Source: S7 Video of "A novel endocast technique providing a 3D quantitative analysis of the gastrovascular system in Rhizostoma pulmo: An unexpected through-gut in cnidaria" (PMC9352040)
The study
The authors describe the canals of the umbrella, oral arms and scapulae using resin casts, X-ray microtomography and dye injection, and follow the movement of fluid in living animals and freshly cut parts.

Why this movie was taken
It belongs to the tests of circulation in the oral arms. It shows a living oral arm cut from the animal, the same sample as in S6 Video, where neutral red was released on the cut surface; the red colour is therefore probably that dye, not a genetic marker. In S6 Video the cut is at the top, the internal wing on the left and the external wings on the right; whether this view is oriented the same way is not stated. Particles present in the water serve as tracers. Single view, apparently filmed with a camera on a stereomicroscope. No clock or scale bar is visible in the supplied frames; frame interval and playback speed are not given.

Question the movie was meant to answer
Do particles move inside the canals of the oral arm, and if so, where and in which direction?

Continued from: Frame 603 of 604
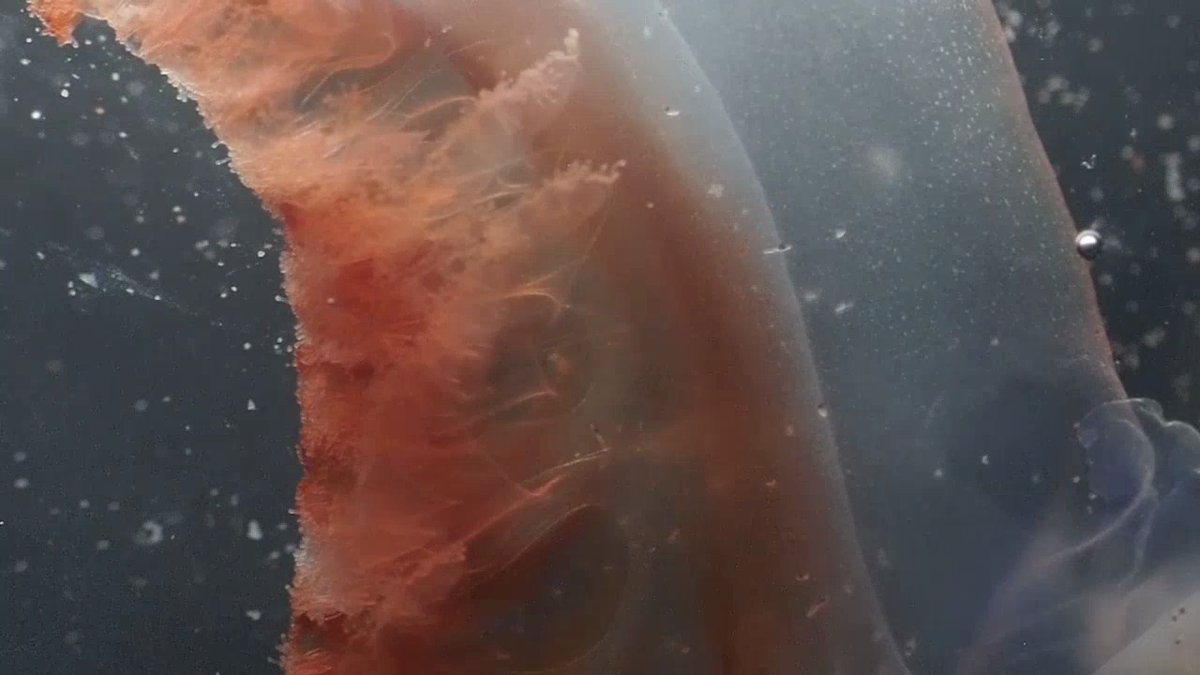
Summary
The cut oral arm of *Rhizostoma* keeps fluid moving inside it without the bell. Throughout the movie (frames 1–603; no clock), particles run in two opposite streams on either side of the most heavily stained strip. About ten to fourteen at a time follow the outer stream beside the mesoglea; six to fourteen follow the inner stream toward the frill side. No rhythmic squeezing accompanies them, and speeds depend on place along the channel more than on time, so continuous beating of the flagellated gastrodermis is the likely driver, though it is not seen. Neutral red stays in the frill, folds and band and does not visibly enter the mesoglea.

Bath water moves in layers outside. The bubble travels along the flank and slows between frames 359 and 507. A reddish speck crosses the gel obliquely, reaches the band's edge near frame 507 and lies over the band by frame 603. A blurred object hops between about frames 527 and 549, perhaps a small swimmer.

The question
Yes, particles move inside the arm, very probably in canals. The outer stream goes with the bubble at up to about eight times its mean speed; the inner stream goes the opposite way at up to about fifteen times. All twenty long outer paths agree in direction. A bath current is a poor explanation, because the streams are opposed, follow the arm's curve, and differ in path from the reddish speck above. In S6 Video, dye released on the cut runs along the mesoglea side of the band away from the cut, then into an external wing. If this view is oriented alike, the outer stream flows toward the arm tip and the inner one toward the stomach. That matches the inward inner and outward outer flow reported for *R. pulmo* hemi-canals and attributed to ciliated gastrodermis [PMC12617847]. Canal walls are not visible, and flow through individual mouths was not shown.

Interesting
1. Inner-stream particles slow beside the folds, then speed up several-fold in the next stretch, at different times but much the same place (for example frames 79–255 and 269–447). A narrowing canal or a change of depth could explain it; a few particles pass the fast stretch slowly, probably near a wall. I am sure of the speeds, not the cause. Tracking beads at several depths and sectioning the same arm would test this.

2. A fringed fold tip near the lower frill draws back steadily until about frame 507, by roughly a third of the bubble's whole path, while the frill hardly shifts. Slow muscle contraction, relaxation after cutting or passive bending are possible. I am sure of the withdrawal only. Comparing arms with and without a muscle relaxant such as excess magnesium, in still water, would test this.

3. Beside the lower frill, a wispy clump (frames 1–603) and most of the moving particles go away from the margin, while a few near the upper frill approach it. A few specks inside the arm also move from the inner stream toward the frill. Outflow through branch canals and mouths is possible, but bath water above the arm slants the same way. I am confident of the motions, not of their source. Beads tracked at several focal depths, beside living and fixed arms, would separate these.

